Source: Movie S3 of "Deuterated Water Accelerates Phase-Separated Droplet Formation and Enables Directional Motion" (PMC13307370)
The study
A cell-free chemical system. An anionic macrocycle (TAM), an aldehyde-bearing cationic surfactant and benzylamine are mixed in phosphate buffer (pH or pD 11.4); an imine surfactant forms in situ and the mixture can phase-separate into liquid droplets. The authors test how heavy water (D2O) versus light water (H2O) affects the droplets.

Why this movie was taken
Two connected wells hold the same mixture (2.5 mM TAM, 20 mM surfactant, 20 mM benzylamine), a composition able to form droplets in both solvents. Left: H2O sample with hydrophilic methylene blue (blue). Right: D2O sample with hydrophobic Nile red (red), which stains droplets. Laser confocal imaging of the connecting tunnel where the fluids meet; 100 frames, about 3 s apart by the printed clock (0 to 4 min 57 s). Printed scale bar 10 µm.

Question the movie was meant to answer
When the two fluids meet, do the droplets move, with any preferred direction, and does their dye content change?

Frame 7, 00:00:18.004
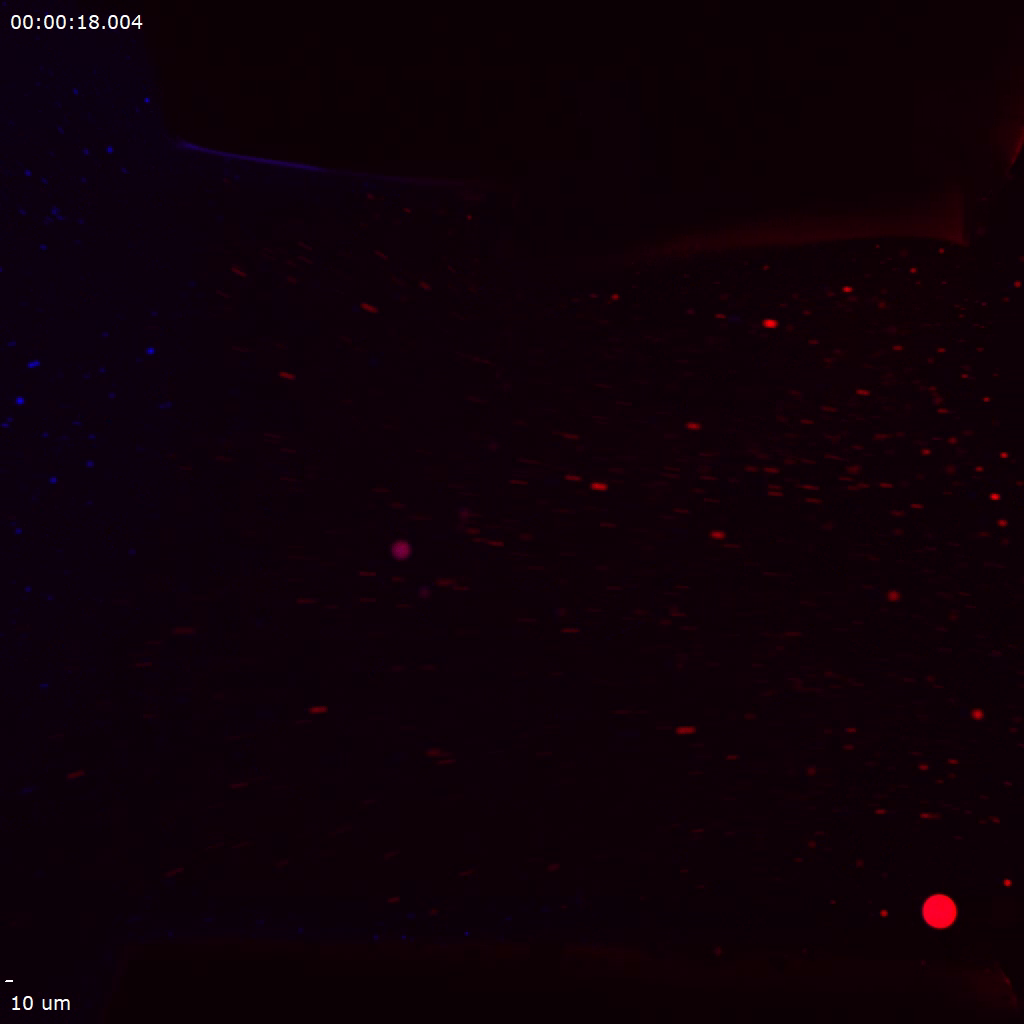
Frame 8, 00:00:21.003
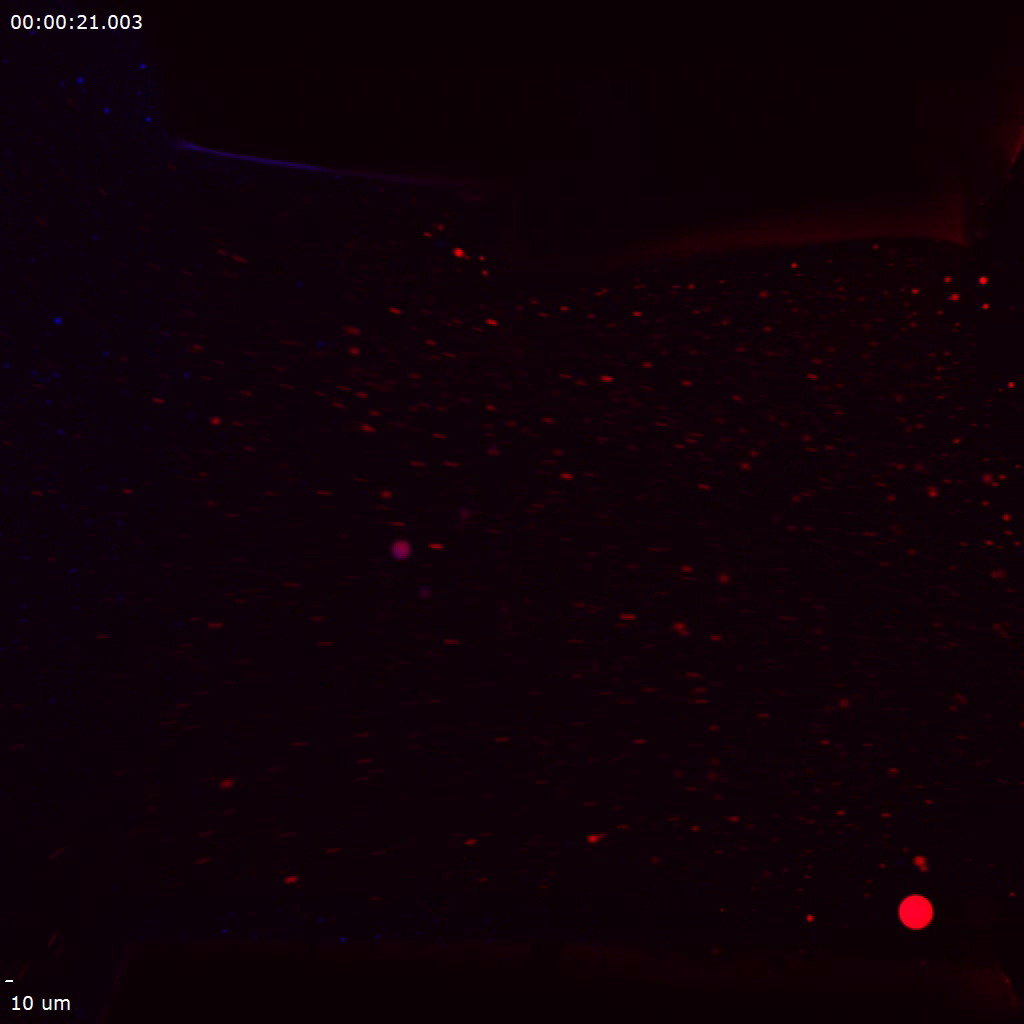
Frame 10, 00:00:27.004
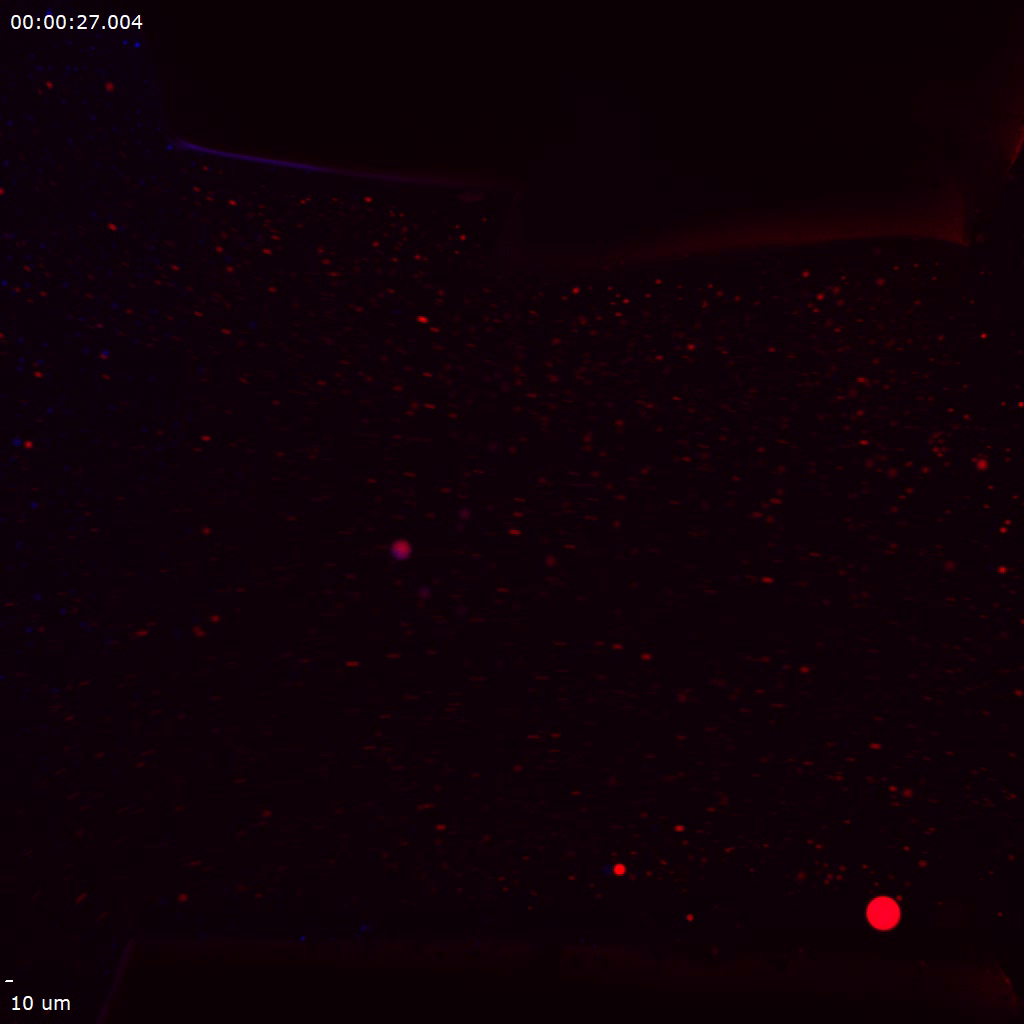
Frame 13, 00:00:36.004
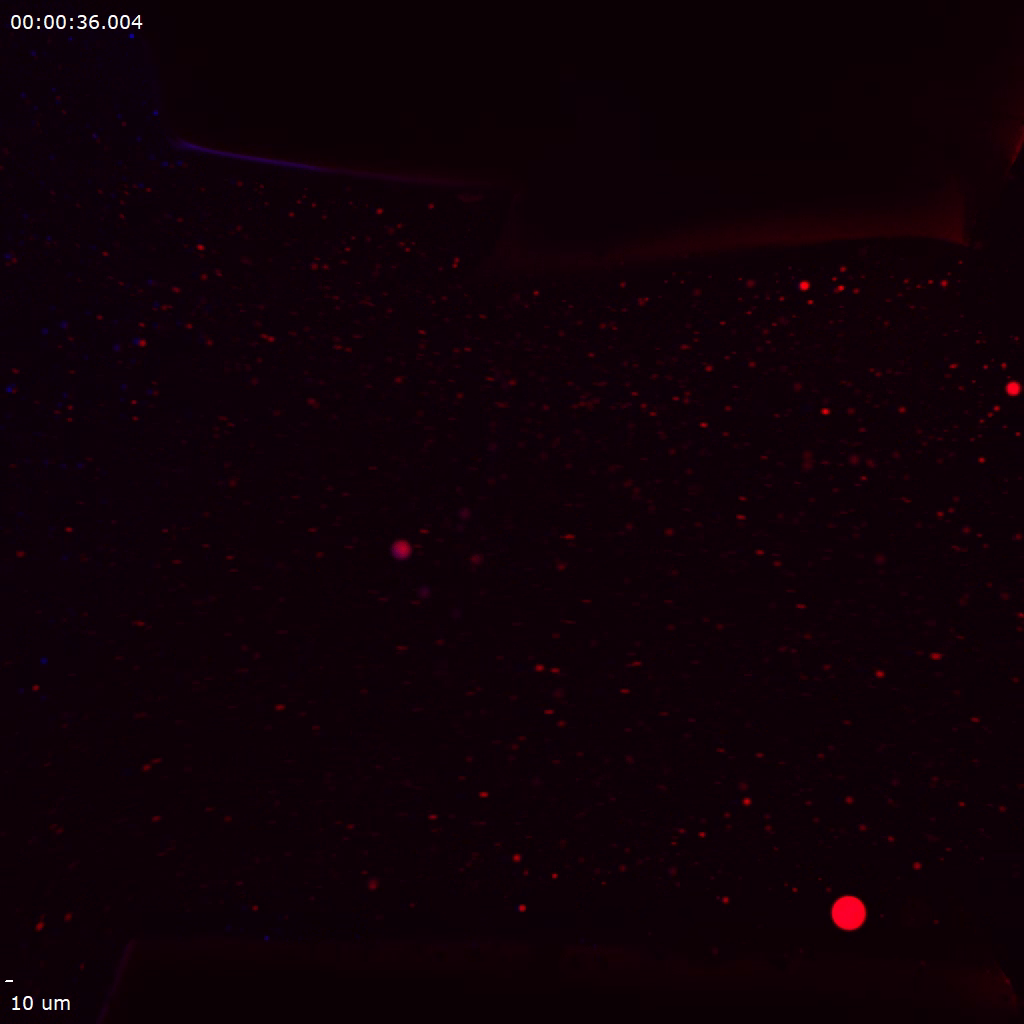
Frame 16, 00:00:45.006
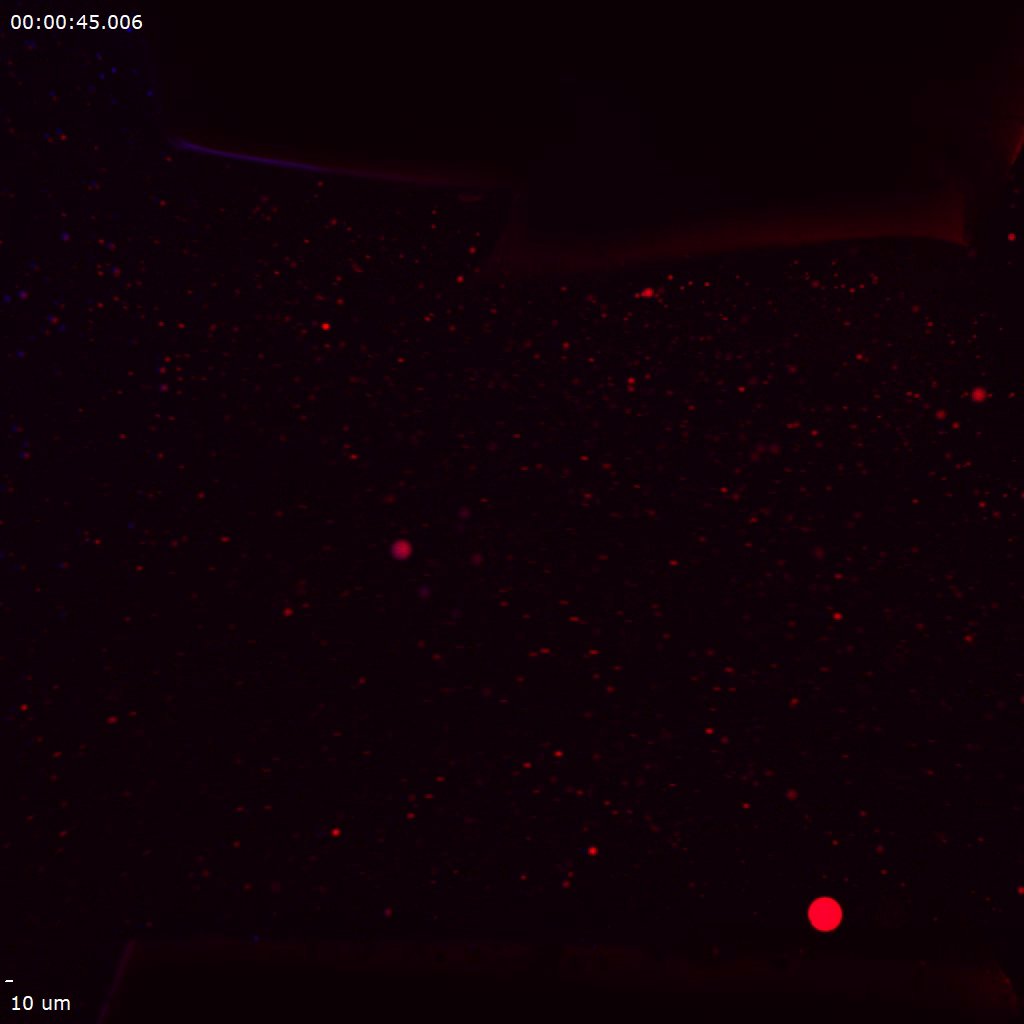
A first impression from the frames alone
The lasting one-way stream may be a density current: heavy D2O underflowing light H2O. Frames: after the 15 s surge, all clear motion runs from the D2O side toward the H2O well for over 4 min. Methylene blue nevertheless arrives from the D2O side from about 69 s and dominates by 141 s. Knowledge: D2O is about 11% denser than H2O. Inference: D2O-rich fluid could run along the floor while H2O-rich fluid returns above, outside this optical section, and mixes down at the D2O end. That would explain the direction, the slow fading and the prolonged return of methylene blue. The direction would then depend on isotope with no droplet propulsion, and a D2O-only control could stand still for a trivial reason. The notes invoke pressure or level differences but never density. Counterpoint: the D2O front already crept this way before contact, so a level difference may be enough.

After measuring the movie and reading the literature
Heavy water may simply flow underneath light water
Droplets said to be pulled from heavy towards light water by surface tension may instead be carried by heavy water sliding under the 11% lighter ordinary water, but no recording looks at more than one height, so the underflow itself is untested.

The decisive test cannot be run: no recording covers more than one height, and my search for return flow failed its own control. Density as the cause is inferred.

Two open wells, one of light and one of heavy water, meet in a tunnel. Droplets then stream to the light-water side, which the authors attribute to surface tension. The stream is real. It is leftward in 8 of 8 late blocks of this movie, slowing from about 32 to 16 µm/s, and in the other mixed-isotope movie, S1. Early tracking is weak: 2 of 10 red blocks had a higher spurious rightward peak. The first reader's claim that blue dye arrives from the heavy-water end fails: background blue rises nearly everywhere at once, slightly later at that end.

Controls suggest a bulk flow that needs the isotope pair. In 2 of 2 mixed movies red heavy-water fluid takes over the imaged plane within seconds of contact; in the one testable heavy/heavy control, S2, blue stays. S4 drifts slowly the opposite way, but contact there preceded recording. Against this, S1's takeover coincides with closing of an air pocket, and in S2 blue also fades at the heavy-water edge.

Heavy water is 10.7% denser, which in this geometry could drive 0.2 to 7.5 mm/s. That is ample, but the upper estimate is too fast and too brief; the slow tail needs an assumed residual contrast. Levels should equalise in about a second or less, yet fluid was already creeping left before contact. Pinned droplets suggest a plane near the glass, where surface-driven flow should run oppositely; they are slightly soft, so height is uncertain.

The surface-tension premise deserves checking. The reported fall from 69.4 to 62.9 mN/m almost exactly matches analysing heavy-water drops with light-water density; rescaled values are 69.4, 69.6 and 69.7. The 3.75-15-15 gap then reverses slightly although S1 still flows the same way. However, a gap of 1.9 mN/m survives for the composition filmed here, in the authors' favour. The density setting was not found. False falls of this type are documented with sedimenting beads.

The paper's text as searched, Fig 5 and Fig S27 do not consider mass density. Dense solution flowing along a chamber floor is known; only its application here is new. I give density 57% as main driver, Marangoni about 25%. Beads tracked at several heights, density matching, swapped wells and repeated tensiometry would decide.

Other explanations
1. Solutal Marangoni flow along the open surface (authors), about 25%. For: needs the isotope pair, moves beads, and 1.9 mN/m survives rescaling in 2.5-20-20. Against: rescaled gap is about zero in buffer and slightly reversed in 3.75-15-15 although S1 flows the same way; near the floor it should run the other way, if the plane is near the floor.
2. Level, pressure or coalescence flow, about 14%. For: leftward creep before contact (frames 1-5); the surge at 15 s is clearly this; wells loaded in a fixed order and never swapped in the text read; one movie per condition. Against: estimated levelling times are 3 ms at 0.7 mm depth, about 1 s at 0.1 mm; one-way flow filling 0.7 mm x 1 mm would carry about 3.6 µL of a 5 µL well (uses the provisional early speed). Pinned menisci or uneven evaporation could still act.
3. Propulsion of individual droplets, about 2%. Against: inert beads move too. My filter test of sharp against blurred spots does not help.
4. Drift or splicing, about 1%. Walls and pinned droplets stay fixed. Red loss and blue rise may include bleaching or out-of-focus light; this touches the dye argument, not the motion.

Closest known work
PMC13307370 (opened, source): same movies and direction; explained by surface tension.
PMC11924236 (opened), nearest for mechanism: in simulation, dense glucose solution sinks and flows out along the chamber floor with return along the top. Same mechanism; closed chamber, different solute, no droplets, no D2O.
PMC9404539 (opened), nearest for the tension check: density not accounted for gives a false fall in pendant-drop tension, linear in density difference. Cause there is sedimented beads.
PMC10544019 (opened): H2O and D2O molar densities. PMC9636167 (opened): densities of mixtures; no flow.
PMC7960712, PMC11579963, PMC9684484: search hits only, Marangoni motion in other systems.
What is left as new: applying a known mechanism and a known error type to this D2O/H2O droplet experiment; not found elsewhere in title/abstract searches.

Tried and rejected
Cross-correlation locked onto fixed structures; replaced by displacement histograms. The first histogram run often peaked at its 6 px exclusion edge; those values were discarded. Return-flow search: none found but the injected control failed, so no conclusion; equal speed of 'sharp' and 'blurred' spots withdrawn for the same reason. 'Blue front from the D2O end' not supported. S4 tracker cannot see steps above 9 px per frame, so fast movers may be missed; the paper reports 15.7 µm/s for D/D. No D2O surface tension retrieved from papers.

